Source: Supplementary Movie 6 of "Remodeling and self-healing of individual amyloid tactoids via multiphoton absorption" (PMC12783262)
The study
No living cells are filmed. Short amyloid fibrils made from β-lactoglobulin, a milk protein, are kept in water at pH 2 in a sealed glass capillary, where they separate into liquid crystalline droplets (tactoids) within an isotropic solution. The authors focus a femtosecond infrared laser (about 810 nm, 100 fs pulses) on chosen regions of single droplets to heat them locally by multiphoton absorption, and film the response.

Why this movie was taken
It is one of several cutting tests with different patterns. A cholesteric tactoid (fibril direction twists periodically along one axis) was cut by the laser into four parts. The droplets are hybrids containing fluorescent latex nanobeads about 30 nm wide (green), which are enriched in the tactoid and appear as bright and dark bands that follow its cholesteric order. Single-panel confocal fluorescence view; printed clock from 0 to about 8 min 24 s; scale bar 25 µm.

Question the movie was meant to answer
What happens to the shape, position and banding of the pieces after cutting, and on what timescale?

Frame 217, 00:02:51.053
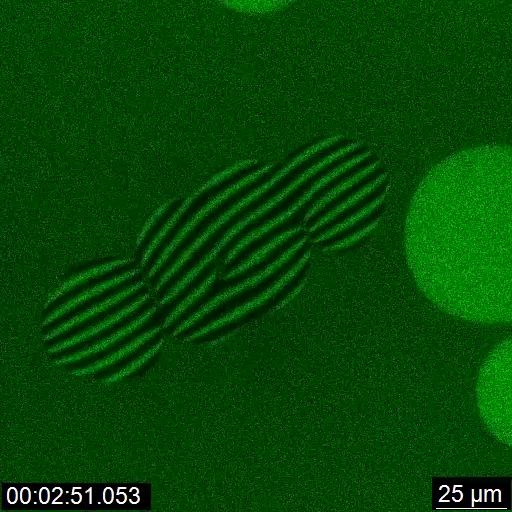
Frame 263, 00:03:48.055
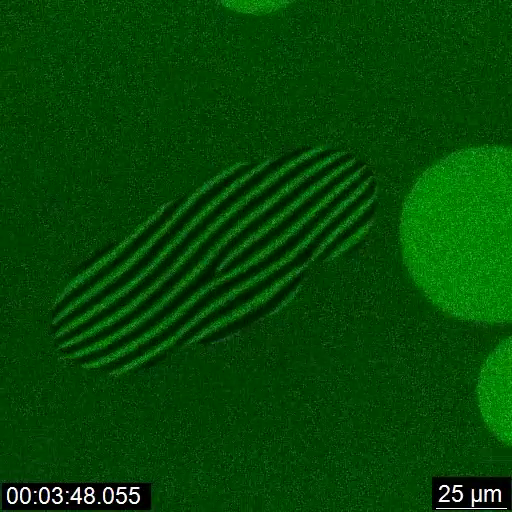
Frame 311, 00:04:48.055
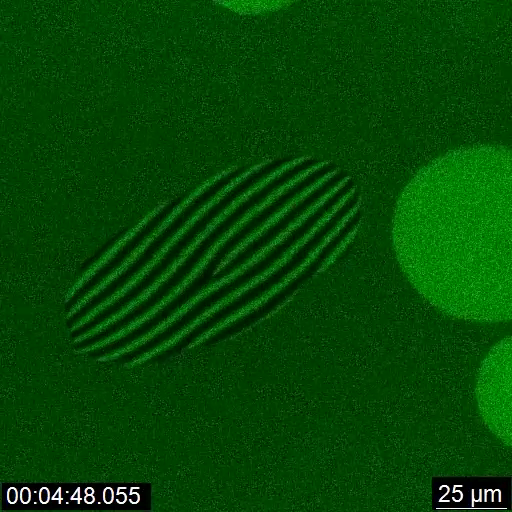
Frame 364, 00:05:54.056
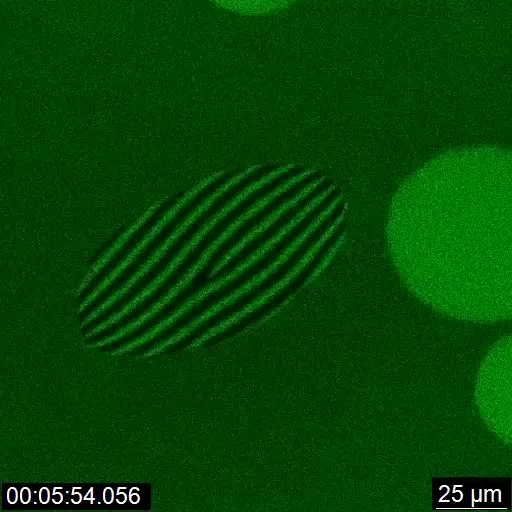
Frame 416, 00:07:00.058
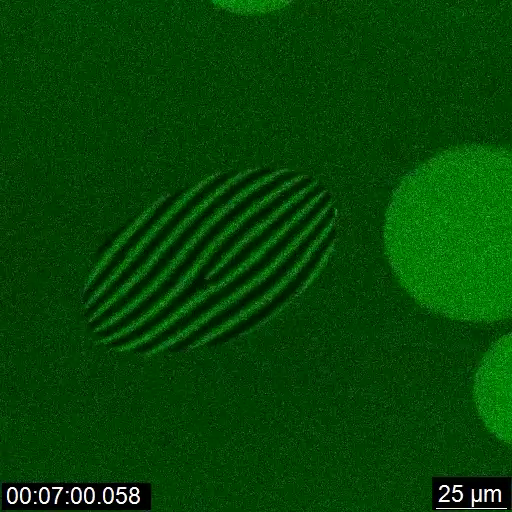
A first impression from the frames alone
Cutting and rejoining leaves a trapped band ending, probably a half-pitch dislocation, whose distortion sharpens while the outline relaxes. Seen: the pocket trapped between the middle pieces (frames 196-217) shrinks, and one bright band then ends there between two continuous neighbours until the last frame. The ending hardly shifts within the droplet. From about frame 346 it looks more distinct, with a dark wedge at its tip and S-bends that persist or tighten. Known: removing an edge dislocation in a layered phase requires climb to the surface or annihilation with an opposite defect. Inference: laser cutting can write a long-lived topological defect, and later shortening loads it elastically instead of expelling it. The dark core may also exclude beads.

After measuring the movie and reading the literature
Rejoined droplet keeps one mismatched stripe
In one striped protein-fibril droplet that was cut into four and fused again, one stripe is left with a dead end that lasts to the end of the film; the authors already note one mismatched band, and the claimed later sharpening was not found when measured.

Tests that could not be run come first: there is no z-stack, no director image and no repeat of this four-piece cut, so depth, core structure and generality are open. Two tests came out against the first reading: the distortion does not sharpen, and the ending does shift.

The droplet is a cholesteric whose fibril direction twists along one axis; beads make each half pitch visible as a band. Healing after a cut requires band-by-band matching, and a mismatch of one band leaves a dislocation.

The band ending is real in this one droplet. Demodulating the stripes gives exactly one phase singularity in 109 of 109 distinct frames from 224 to 485. One side has eight bands in all 11 averaged windows. The other has nine in most, but ten in three windows at one offset and eight in one at the other. The middle gap joins at its lower edge, then from above, and its pocket closes at frames 217-224 where the ending then sits. Three other rejoining movies end without one: 0 of 62 late frames, with a detector that found all eight injected singularities. The outcome is thus 1 of 4 rejoined droplets and 1 of 3 joins here.

Why this join failed is untested. Closure from both ends is a tempting cause, but the left join also shows an isolated dark spot inside the outline at frame 242 and healed without a singularity. I do not claim a closure rule.

After frame 250 tilt and curvature around the core are flat or fall slightly; only spacing variation rises. Simulation shows that tilt responds to sharpness, though its absolute values do not match the droplet. Elastic loading is unsupported. The core moves about 6.4 µm along the bands while the droplet shortens from 139 to 90 µm; climb and uneven flow cannot be separated.

The dark wedge exists and develops mostly before frame 376, then levels off. Blur of an ideal dislocation can give a similar spot without bead depletion; bead exclusion is neither shown nor excluded.

The paper already shows the ending. Supplementary Fig. 18 carries stills of it and its caption says recovery came 'with only one mismatched band'; its pre-cut panel shows continuous bands. The main text speaks only of recovery. Fusion defects that outlast outline relaxation were described in cellulose nanocrystal tactoids in 2016 (PMC4857480). What is left as new is a few measurements on one droplet in one plane.

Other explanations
1) Defect already present before cutting, about 8%. Against: the pre-cut still in Supplementary Fig. 18 shows continuous bands; but it is small, one plane, and the droplet later rotated. 2) The extra band only enters the plane by tilt or focus change, about 10%. Against: the ending is sharp, at the old join, and lasts over 5 min. Not excluded without a z-stack. 3) Compression or repeated-frame artefact, under 2%: present in all 109 distinct frames and in the paper's stills. 4) Dark wedge as bead exclusion versus optical geometry: a blurred ideal dislocation without bead depletion gives core minima of about 15-33 against dark bands of 34 for blur 3-4 px, darker still at 5 px. Geometry can suffice, but the point-spread function is unknown, so bead exclusion is neither shown nor excluded. 5) Drift along the bands as climb versus uneven flow during shortening: undecided, no material markers.

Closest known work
Nearest opened: PMC12783262 (source), same droplet, mismatch noted in a caption without analysis. Next: PMC4857480 (cellulose nanocrystal tactoids, 2016; passages read): fusion leaves defects as bands 'bend, fold, elongate or dislocate', often never healing, while outlines become more regular ellipsoids. Same: a fusion defect outlasts outline relaxation. Differs: natural fusion during drying, cellulose, polarised light, no laser. PMC9120485 (passages read): tactoid relaxation; coalescence and defect evolution out of scope; it cites a 2018 paper on 'defective coalescence' that one search did not find. PMC13325512 (opening only): edge dislocations in a different layered phase. Left as new: only measurements on one droplet (single winding, persistence to 504 s, 6.4 µm shift along the bands).

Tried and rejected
Sharpening: tilt, curvature, core amplitude and core area on core-centred averages do not rise; only spacing variation does, and in simulation that goes with a broader defect. Bead exclusion: not needed in a geometric blur model, not excluded. Closure-order rule: withdrawn as a claim; 1 trapped join, right join open-ended and clean, left join probably pocketed and clean. Not run: gap-closure timing at every join, piece-by-piece band counts before contact, material-flow correction of the drift. Repeated frames checked. Early singularities at gaps not counted.

